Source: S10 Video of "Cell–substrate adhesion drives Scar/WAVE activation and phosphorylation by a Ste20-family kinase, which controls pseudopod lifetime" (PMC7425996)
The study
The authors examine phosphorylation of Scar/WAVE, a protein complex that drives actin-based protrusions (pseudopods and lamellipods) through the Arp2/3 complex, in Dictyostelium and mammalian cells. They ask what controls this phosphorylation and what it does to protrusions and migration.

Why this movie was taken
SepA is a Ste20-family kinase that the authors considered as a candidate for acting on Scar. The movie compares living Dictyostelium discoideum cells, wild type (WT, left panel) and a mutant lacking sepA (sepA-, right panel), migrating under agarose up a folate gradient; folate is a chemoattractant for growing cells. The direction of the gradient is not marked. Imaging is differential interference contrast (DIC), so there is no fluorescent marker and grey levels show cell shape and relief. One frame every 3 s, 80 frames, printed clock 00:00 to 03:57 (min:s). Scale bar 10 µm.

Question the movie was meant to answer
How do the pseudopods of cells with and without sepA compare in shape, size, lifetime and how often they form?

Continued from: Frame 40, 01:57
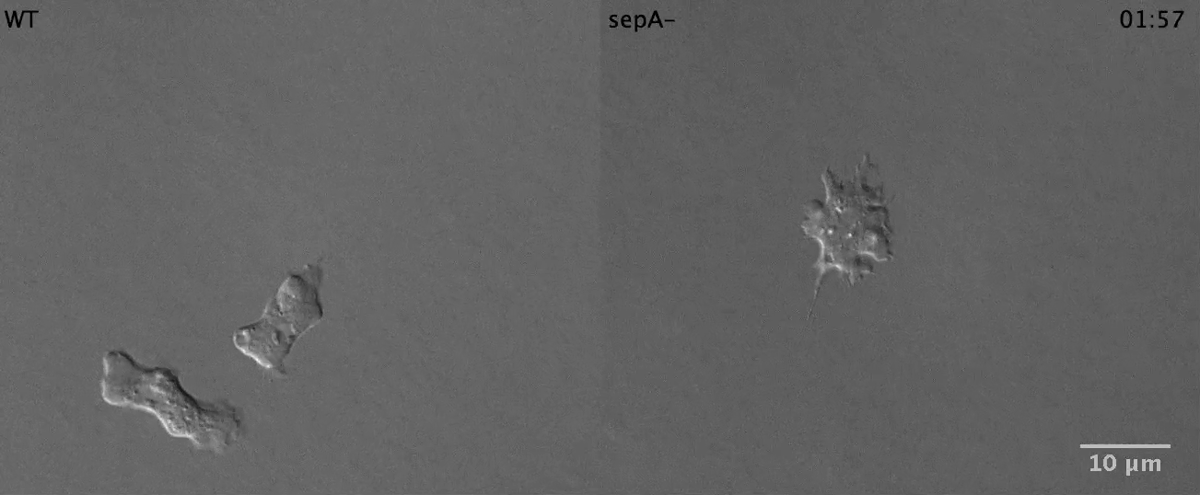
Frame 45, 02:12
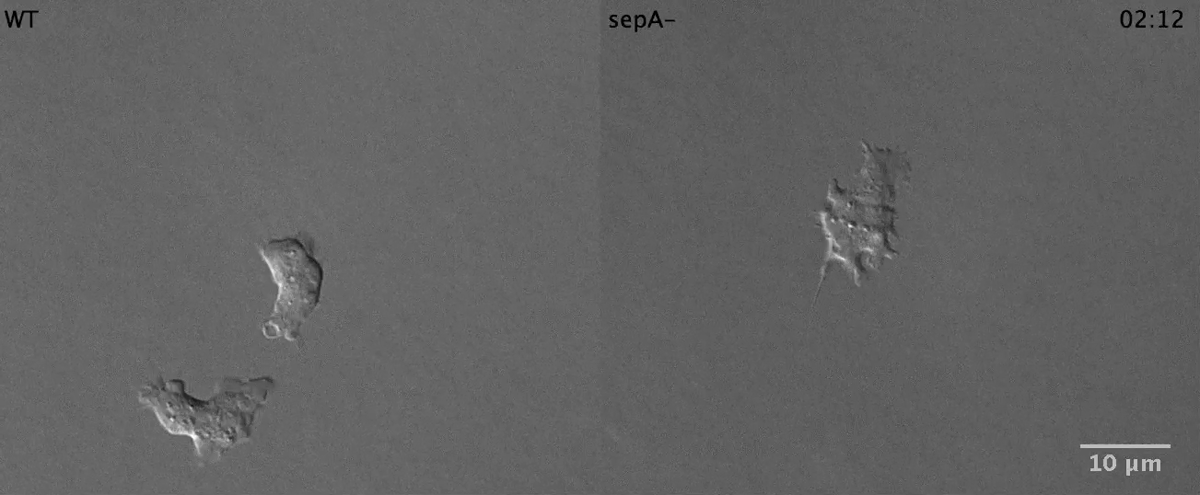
Both wild-type cells replace stalled fronts, but in different ways. The vacuole-bearing cell re-fires where its last push had failed: beside the old threads, a smooth finger about 2 µm wide and over 3 µm long appears within 3 s. It broadens by 02:03 into a 4-5 µm lobe, then stalls as granules move in and its end flattens. That speed allows a bleb, though Scar/Arp2/3 may have driven or taken over the expansion. The vacuole end narrows and follows by about 3 µm, so it is the rear again.

The neighbour reverses. Its squared front turns ragged from 02:03 and retracts about 4 µm, while the opposite end grows a thin arm over several frames, as expected for actin-driven extension. A small round bulge appears on its flank by 02:09, possibly a bleb.

The sepA- cell now fills the space beside its leading spike with a thin, ruffled sheet, while its opposite flank draws in by almost 2 µm and its tail thread shortens. Its protrusion is therefore less dispersed than I described, although its front advances only 1-2 µm in 15 s.

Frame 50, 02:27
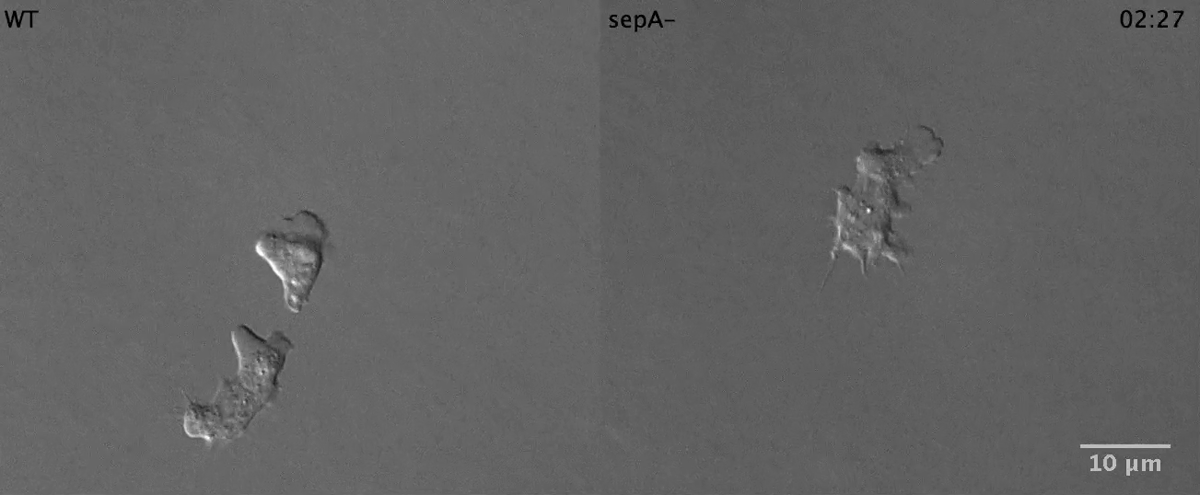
The vacuole-bearing wild-type cell pauses at its blunt front while its rear catches up, then protrudes again. One front corner swells by 02:15 but goes no further. The vacuole end moves up about 3 µm and tapers, as expected from rear contraction, leaving a wedge. A small cap at the other corner at 02:24 becomes a granule-free sheet by 02:27, about 2.5 µm deep; either rapid Scar/Arp2/3 assembly or a bleb could explain it.

Its neighbour completes its reversal. A smooth, 3 µm-wide finger advances about 1.6 µm per 3 s until 02:21, then stalls. A second lobe appears beside it by 02:24 and takes over, filling with granules at its base as the first shrinks. The former front withdraws about 5 µm onto retraction fibres.

The sepA- cell grows one thin, rounded lamella, extending steadily by nearly 1 µm per 3 s, which favours actin assembly over blebbing. Its trailing edge follows by only 1-2 µm. Its protrusion is now clearly focused, so the dispersed state was temporary.

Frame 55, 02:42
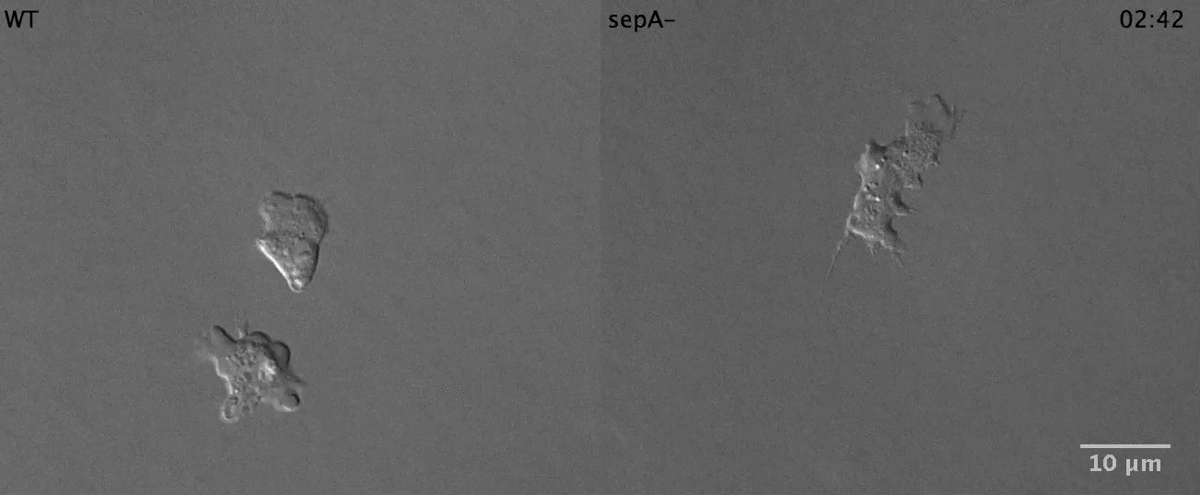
The vacuole-bearing wild-type cell turns its corner protrusion into a broad front. The new sheet goes ragged at 02:30, then spreads sideways over several frames into a square lamella about 7 µm wide. That gradual widening favours Scar/Arp2/3-driven assembly over the bleb I had allowed for. Granules enter the sheet, and the vacuole end follows by about 2 µm, so rear and front stay coupled.

Its neighbour loses its single front. The leading lobe extends until 02:33 but tapers to a spike, stalls and withdraws. A smooth bulge appears at its base within 3 s and fills the flank, then rounded knobs arise on the opposite side by 02:39-02:42 as the old foot draws up. Contraction may be driving blebs there, though some could be small pseudopods.

The sepA- cell still advances its lamella steadily, by about 4 µm in 15 s, and granules fill the arm behind it. The edge turns ragged by 02:39 while the tail thread stays anchored, so the cell elongates. This front has now lasted roughly 30 s without SepA.

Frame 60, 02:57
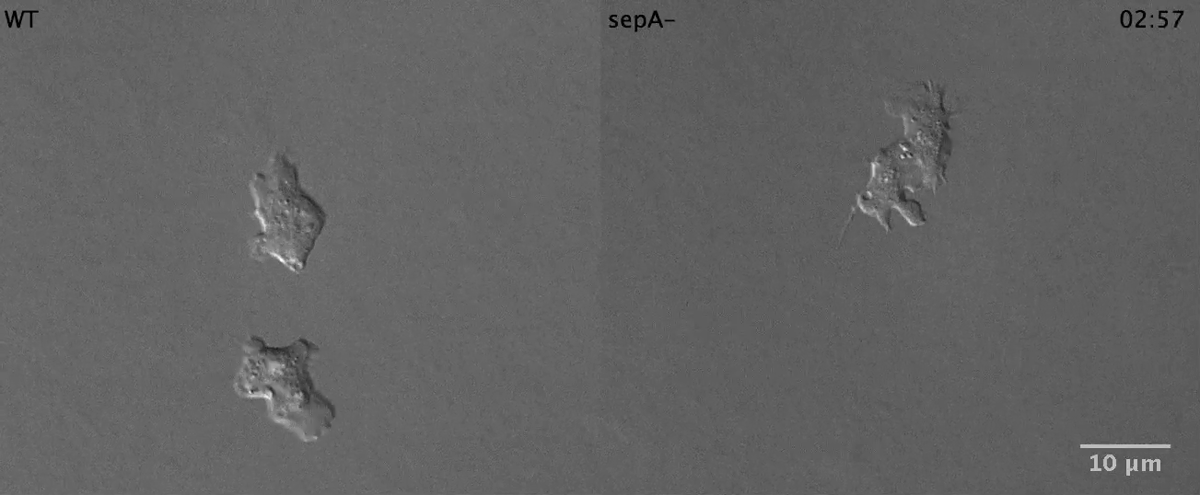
Both genotypes are trading an old front for something else, but the wild-type cells do it by starting new sites while the sepA- cell stalls and consolidates. The vacuole-bearing wild-type cell narrows its square lamella: a smooth knob rises from it by 02:48 and becomes a tapered pseudopod over several frames, advancing the front about 4 µm. That pace fits Scar/Arp2/3 activity concentrating at one site. A small ruffle persists on the flank, and the rear follows by about 2 µm.

The neighbour's row of rounded knobs flattens by 02:48-02:51, as expected if they are blebs healing. A smooth, roughly 3 µm lobe pops out at one corner within 3 s, then sharpens to a spike and shrinks. A thin sheet across the cell meanwhile grows steadily by about 4 µm and becomes the new front as the other feet withdraw, favouring actin assembly.

The sepA- front gains about 1.5 µm by 02:48, then stalls and turns spiny. Granules fill it, and rear spikes and tail thread shorten by 3-4 µm, so contraction continues after the front stops. Yet from 02:48 one rear foot lengthens by about 2 µm into a smooth club, so protrusion, or cytoplasm forced rearward, has not ceased everywhere.

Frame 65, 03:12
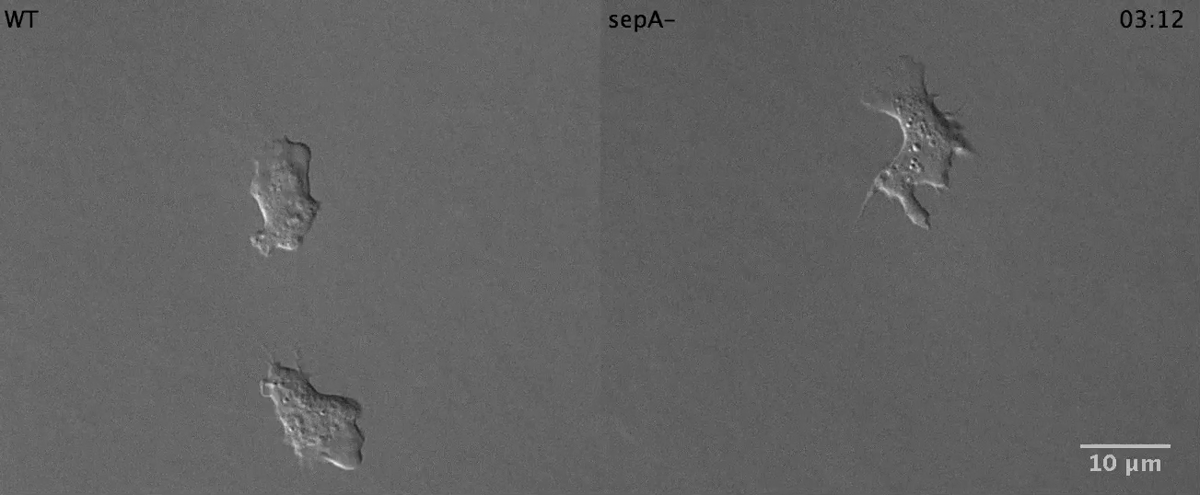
The wild-type cells are moving by renewing their fronts while their rears follow. The vacuole-bearing cell's tapered pseudopod gains little until 03:09, when a smooth shoulder about 3 µm wide fills in beside its tip within 3 s. This could be a bleb or a rapid Scar/Arp2/3 burst. Its rear advances almost 2 µm, and a spread foot there condenses into a knob.

The neighbour's thin sheet splits into two lobes by 03:03 and turns ragged. A smooth, rounded edge then bridges them by 03:09, so the front is rebuilt rather than lost. Granules stream in behind it and the old feet shrink to retraction fibres, giving about 4 µm of net movement.

The sepA- cell restarts protrusion, so its stall was only a pause. By 03:03 thin sheets emerge from two front corners while a spiky flank also extends, and the leading tip gains nearly 3 µm. One rear foot stays put, so the cell stretches between competing arms, and the arms are already narrowing by 03:12.

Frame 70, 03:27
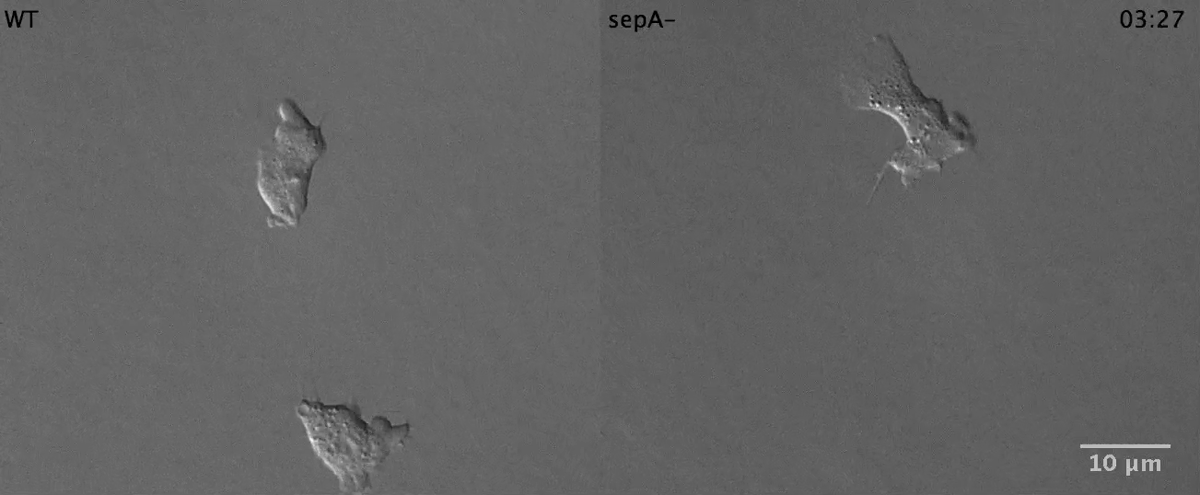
The sepA- cell rebuilds one broad front from competing arms, while both wild-type cells keep replacing local ones. Its two front arms, which I had described as narrowing, are joined from about 03:18 by a thin sheet, forming a fan roughly 9 µm wide whose tip advances nearly 3 µm. That gradual filling favours Scar/Arp2/3-driven assembly over blebbing. Vesicles stream in as the formerly fixed rear foot withdraws about 5 µm, though a tail thread still holds and a ruffled flank persists.

The vacuole-bearing wild-type cell's front corner rounds at 03:15, then turns ragged and stalls. A smooth bulge arises at the other corner by 03:24 and becomes a 2 µm-wide finger, either a bleb or a new pseudopod; its rear follows by about 3 µm.

The neighbour's flank bulges at 03:18, extends to a point, then thins to a knob-tipped arm. By 03:27 its tip is ragged and a rounded bulge sits near its base, possibly a bleb.

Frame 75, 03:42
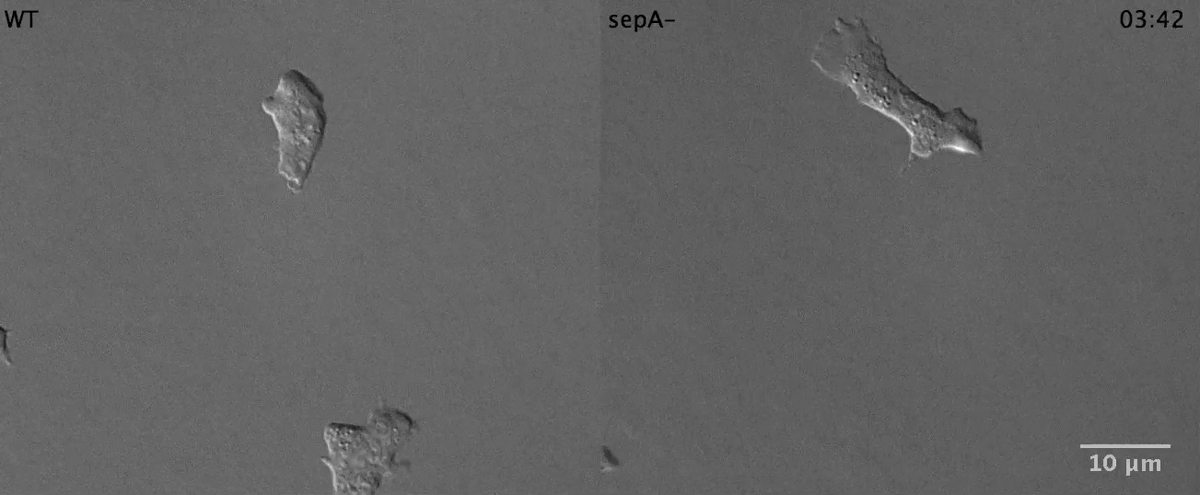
The vacuole-bearing wild-type cell shows its cycle in sequence: fast protrusion first, then filling, then rear contraction. Its finger, about 2.5 µm wide, lengthens by roughly 2.5 µm within 3 s and then barely advances. By 03:33 it is smooth and sharply demarcated from the granular body, which fits a bleb, although a rapid Scar/Arp2/3 burst could also exclude organelles. Granules then enter, and a lobe beside it fuses into one rounded front. The rear moves up steadily by almost 4 µm, probably pulled by myosin II. A small flank knob by 03:42 could be a new bleb or pseudopod.

In the neighbour, the rounded bulge swells by 03:30 and engulfs the thin arm, then turns ragged and granular. It becomes a spreading front, so the arm was rescued, while the opposite corner withdraws.

The sepA- fan keeps advancing by about 3-4 µm, staying broad while its edge becomes scalloped. One rear foot retracts, but the flank still holds, stretching the cell to about 22 µm.

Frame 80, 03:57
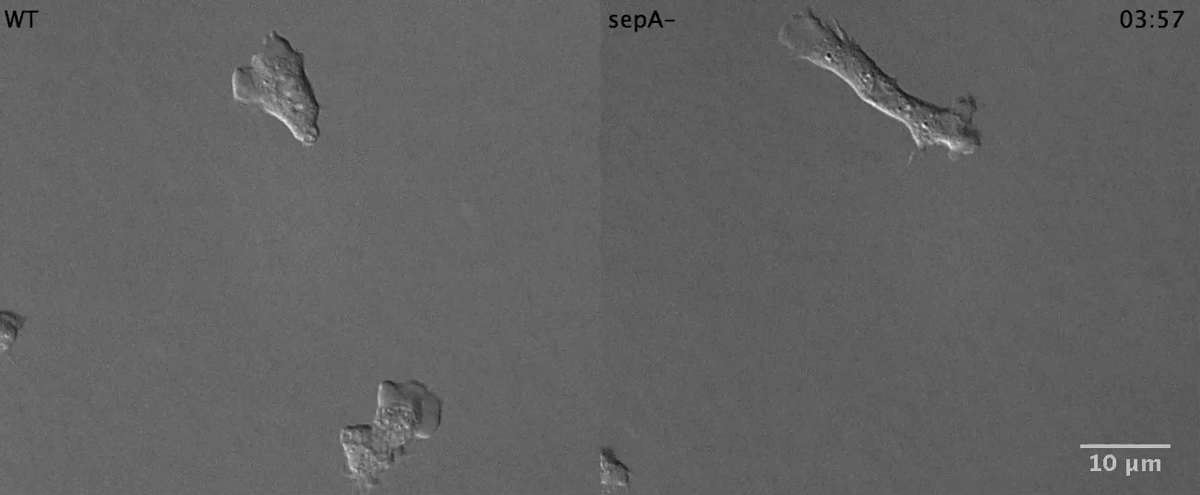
By the end, the sepA- cell is prolonging one front while the wild-type cells keep replacing theirs. Its main front advances steadily by nearly 4 µm, favouring sustained actin assembly, although the fan narrows and leaves spikes along one side. The rear holds and a ragged flank protrusion grows there, so the cell stretches to about 25 µm: protrusion outpaces rear release.

The vacuole-bearing wild-type cell's flank knob becomes a 3 µm lobe over several frames, so it was no transient bleb. A small finger at the front is absorbed into a rounded edge by 03:54, then a tapered tip. The rear follows by about 5 µm, keeping the cell compact.

The neighbour's front shrinks to a ragged remnant, then smooth, granule-free lobes fuse by 03:57 into a front about 7 µm wide, through blebbing, rapid Scar/Arp2/3 assembly or both.

These few cells suggest longer-lived fronts without SepA, but broad pseudopods occur in both genotypes, and neither Scar phosphorylation nor general frequencies can be judged here.

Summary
A *Dictyostelium* cell moves by building actin-rich fronts, filling them with cytoplasm and contracting its rear. Scar/WAVE and Arp2/3 normally drive the fronts and myosin II the contraction, though no marker shows these molecules here.

The vacuole-bearing wild-type cell kept changing fronts. Two fronts competed from 00:15 to about 01:15 and pulled in opposite directions, with the old rear drawn into the side between them; the cell slowed to about 1 µm per 15 s around 00:45-01:00. From about 01:45 it turned and moved about 29 µm almost straight, as new lobes appeared near the old front and the rear followed. Its neighbour reversed around 02:12 and rebuilt its front repeatedly.

The sepA- cell began with a broad fan, which split by 00:18 and became two competing arms by 00:36. It rounded up with dispersed spikes at 01:42 while still moving about 2 µm per 15 s, then built a steady lamella by 02:27. After a stall near 02:57 it re-formed a fan by 03:27 and stretched to about 25 µm. SepA is therefore not required for protrusion, retraction or net movement. Over the whole movie the sepA- cell moved about 36 µm net and the wild-type cell about 25 µm, mainly because the wild-type cell changed direction.

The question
The movie answers partly.
- Shape and size: wild-type fronts are often smooth lobes 2-4 µm wide (00:18, 01:42), though some reach 6-7 µm (02:42, 03:57). The sepA- fronts are often thin, ruffled sheets, up to 9 µm wide (00:00, 03:27).
- Lifetime: many wild-type lobes extend for only 3-15 s. The sepA- fronts often advance for 30 s or more (00:00-00:33, 02:12-02:48, 03:18-03:57). In other work wild-type Scar patches last about 11-12 s, and about 16 s when Scar and Abi cannot be phosphorylated (PMC8700165).
- Frequency: the wild-type cells seem to start new sites more often, but splitting and merging make counts unreliable.

The trend is larger, longer-lived fronts without SepA, but with essentially one mutant and two wild-type cells it is only suggestive. Scar phosphorylation is not visible. A companion movie of the Scar complex (HSPC300-GFP) in the same genotypes agrees: one wide cap persists at the sepA- front for over 36 s before splitting, while distinct caps on wild-type fingers last roughly 3-9 s.

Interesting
1. *Fast, smooth wild-type lobes.* Several appear within 3 s, and some then turn ragged and granular. They look like blebs, yet in the companion movie some equally fast wild-type fingers carry a Scar cap at the tip, and at least one lobe shows none. Speed and smoothness alone therefore cannot separate the two, and both may occur. Confidence is moderate that many are Scar-driven. Test with faster imaging of F-actin, Scar and membrane markers, and with myosin II inhibition.

2. *Stretching of the sepA- cell.* By 03:57 the front has outrun a rear that holds and ruffles. Persistent protrusion, slow adhesion release or weak rear contraction could explain this. The stretching is clear, its cause uncertain. Test with myosin II-GFP, interference reflection microscopy of contacts, and SepA re-expression.

3. *Persistent fronts are not needed for straight movement.* After 01:45 the wild-type cell, renewing short-lived lobes beside one another, covers about 29 µm in 135 s, against about 18 µm for the sepA- cell. Where the next front forms may matter as much as how long each lasts. I am confident of the paths, not of a link to SepA. Test by tracking many cells of both genotypes with active Rac and Scar markers.

